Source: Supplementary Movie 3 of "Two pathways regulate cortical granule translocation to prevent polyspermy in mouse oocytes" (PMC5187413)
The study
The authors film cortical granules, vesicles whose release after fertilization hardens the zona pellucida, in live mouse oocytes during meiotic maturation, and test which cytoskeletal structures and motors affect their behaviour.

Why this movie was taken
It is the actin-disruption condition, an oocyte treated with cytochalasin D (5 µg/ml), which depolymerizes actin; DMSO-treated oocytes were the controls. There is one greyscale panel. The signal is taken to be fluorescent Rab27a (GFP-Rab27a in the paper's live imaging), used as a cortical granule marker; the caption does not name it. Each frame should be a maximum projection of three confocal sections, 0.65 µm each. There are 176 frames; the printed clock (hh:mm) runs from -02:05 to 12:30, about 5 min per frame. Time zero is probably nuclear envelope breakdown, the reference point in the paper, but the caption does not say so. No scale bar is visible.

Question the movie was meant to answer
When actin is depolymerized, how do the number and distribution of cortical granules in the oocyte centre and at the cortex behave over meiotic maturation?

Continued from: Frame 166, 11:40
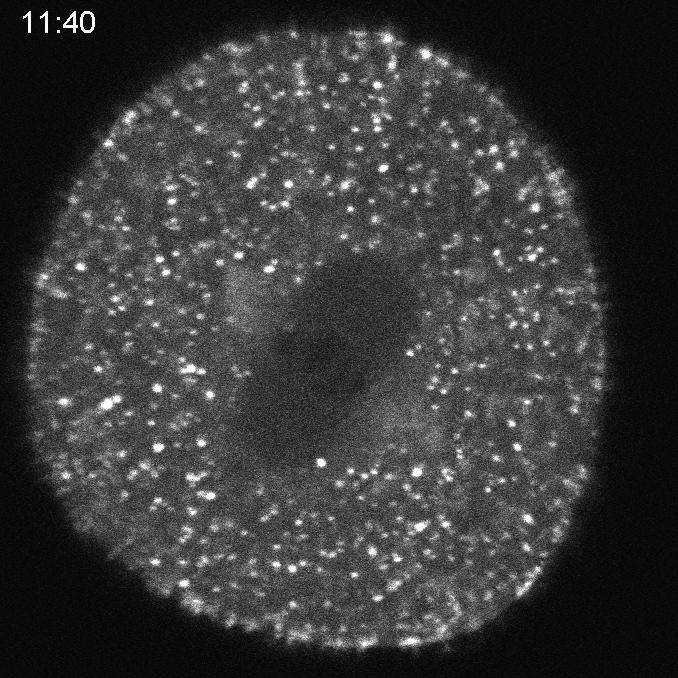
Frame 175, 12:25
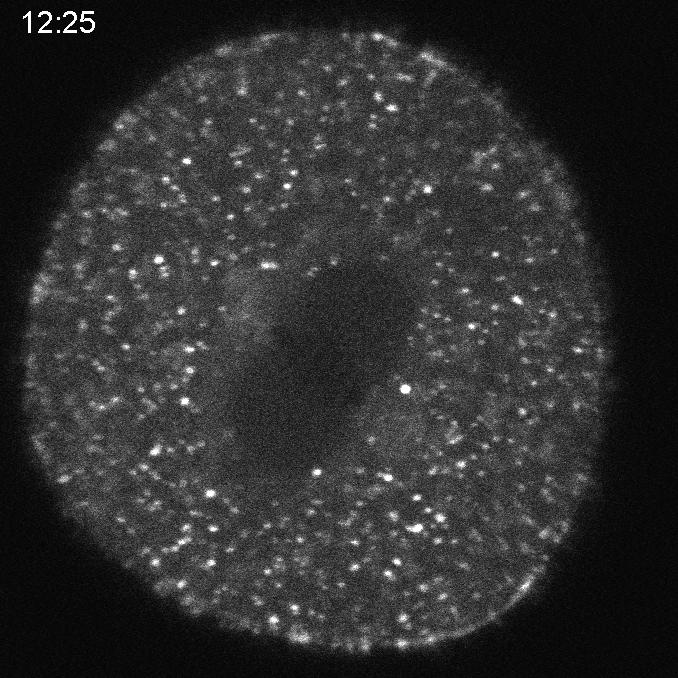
The oocyte remains in apparent metaphase I more than twelve hours after probable envelope breakdown, with a central spindle and granules still stranded in the interior. Several parallel dark bars, probably chromosomes, cross the spindle's middle at 12:05–12:15, and a compact dark band is still there at 12:25 although the whole image is dimmer. No two separating sets or polar body appear, so anaphase has not visibly begun.

One bright granule or cluster lies close to the spindle end from 12:10 to 12:25, and another farther out hardly moves. A third spot on the flank, if it is the same one throughout, shifts along the spindle edge by about 6% of the cell's diameter between 11:55 and 12:25. Some local mobility therefore survives without actin, perhaps microtubule-linked or passive, but it is not directed at the cortex.

Fewer and dimmer granules show at 12:25, but cytoplasm and spindle interior dim too, each by about a fifth to a quarter between 12:20 and 12:25. So uniform a loss points to weaker recorded signal rather than clearance or exocytosis. The rim has not filled, in contrast to the even, bright rim of the study's control oocyte a few hours into maturation, so delivery probably needs actin.

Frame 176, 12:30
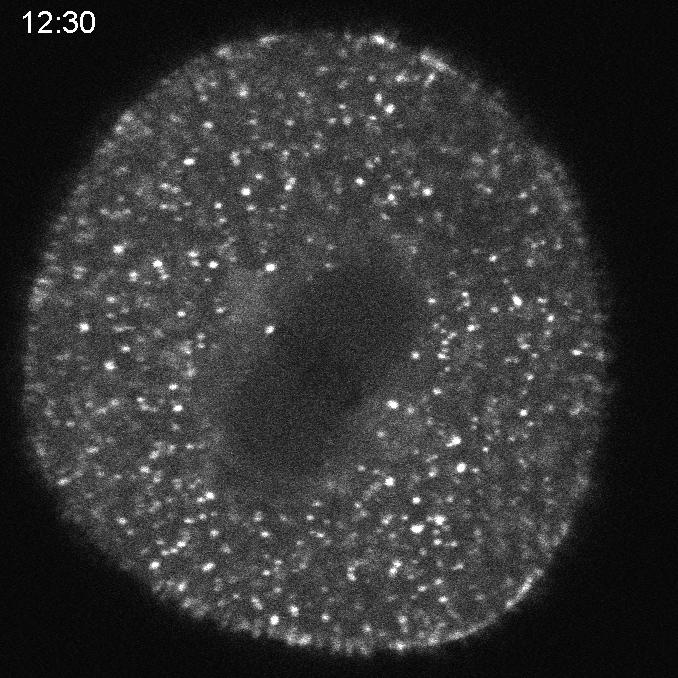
The oocyte ends the movie with its granules still stranded in the cytoplasm and no sign of anaphase. Interior Rab27a spots are numerous and bright again at 12:30, and spindle and cytoplasm signal have partly recovered with them, so the dimming at 12:25 was a drop in recorded signal rather than granule loss or exocytosis.

Most bright granules between spindle and cortex hold their positions. Those at the spindle edge are more changeable. The flank granule, if it is the same one, moves another 3% or so of the cell's diameter along the edge, the one at the spindle end is no longer identifiable, and other spots appear on both flanks. This fits local, perhaps microtubule-linked or passive, mobility plus exchange with neighbouring planes.

The spindle domain remains central at the same tilt, with a dark band of probable chromosomes still at its middle. Over the whole movie the interior never visibly clears and the patchy rim never fills. The study's control oocyte empties most of its interior and builds an even rim within about four hours of time zero, so granule delivery probably needs actin, although one oocyte of each kind is shown and poor oocyte health could contribute.

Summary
Cortical granules must reach the plasma membrane before fertilization. In other work, myosin Va and Rab11a vesicles carry them there over an actin network, which cytochalasin D should dismantle. At -02:05 this prophase oocyte already has a beaded rim of Rab27a granules and many more inside. Meiosis resumes anyway: the nucleolus disappears between 00:10 and 00:25 while the nuclear clearing shrinks and then widens again, and by 01:25 it is an oblong, granule-free domain, probably the forming spindle with associated membranes. Dark bars, probably chromosomes, first line up loosely across its middle at about 02:40, scatter from 03:25, and hold a persistent band from about 05:05 to the end. The domain stays central at nearly the same tilt until 12:30, with no visible anaphase or polar body, which fits blocked actin-dependent migration.

Granules remain throughout the surrounding cytoplasm. Bright ones that can be followed mostly drift with the cell, increasingly so over the hours, while some near the spindle shift locally. Individual spots become brighter, but the interior never clears and the rim never fills evenly. The simplest reading is that delivery stalls without its tracks.

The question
With actin depolymerized, the oocyte keeps abundant granules in its interior and shows no cortical filling. Detected interior spots do not decline: their density rises by about half between -02:05 and the later hours, probably because brighter spots are easier to detect. The rim's bright points go only from about 1.55 to 1.75 times the cytoplasm, while the rim becomes patchier, with clumps staying at fixed places for hours. In the control oocyte, by the same measure, interior density falls by about 60% by four hours, while the rim rises from about 2.0 to 3.2 times the cytoplasm. The control's interior fills again with spots from about 09:00, around and after division, so the comparison is clearest in the first hours. The oocyte lacking formin-2 also keeps central granules, but its rim brightens and the layer just beneath it thins, so cytochalasin D seems to stop even short-range delivery.

The movie with its control answers well for distribution, less well for number. Clusters, focus shifts (02:50), dips in signal (12:25) and thin sections limit counts, and one oocyte per condition cannot exclude poor health as a contributor.

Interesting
First, Rab27a spots grow brighter while the diffuse signal inside the spindle poles falls by about a fifth between 00:40 and 07:20 as diffuse cytoplasmic signal stays steady. Rab27a may be moving from a soluble pool onto granules; clustering, fusion and continued expression could add to it, and a denser spindle could also exclude soluble protein. The brightening is fairly certain, its cause is not. Electron microscopy, or endogenous granule staining with lectin, would test this.

Second, granules rarely enter the spindle domain, and from about 05:00 they thin beside it as diffuse patches grow on both flanks, to about 10–15% above the cytoplasm by 11:30–12:15. Similar patches flank the central spindle without formin-2. Packed ER or mitochondria may form a leaky barrier, while microtubules could move granules along its edge. Exclusion is clear; the barrier is a guess. Co-imaging ER, mitochondria and microtubules, and adding nocodazole, would test it.

Third, the oocyte shows no anaphase by 12:30, two hours after the control extrudes its polar body. Losing actin need not prevent chromosome separation: Spire1/2-depleted oocytes enter anaphase on time (PMC3128265), and oocytes given cytochalasin D after spindle migration still begin anaphase (PMC6168559). Checkpoint delay, poor health or imaging stress could explain this. My confidence is moderate, since chromosomes are unlabelled. A chromosome label, cyclin B1 or securin reporters, an Mps1 inhibitor and more imaged DMSO controls would distinguish these.

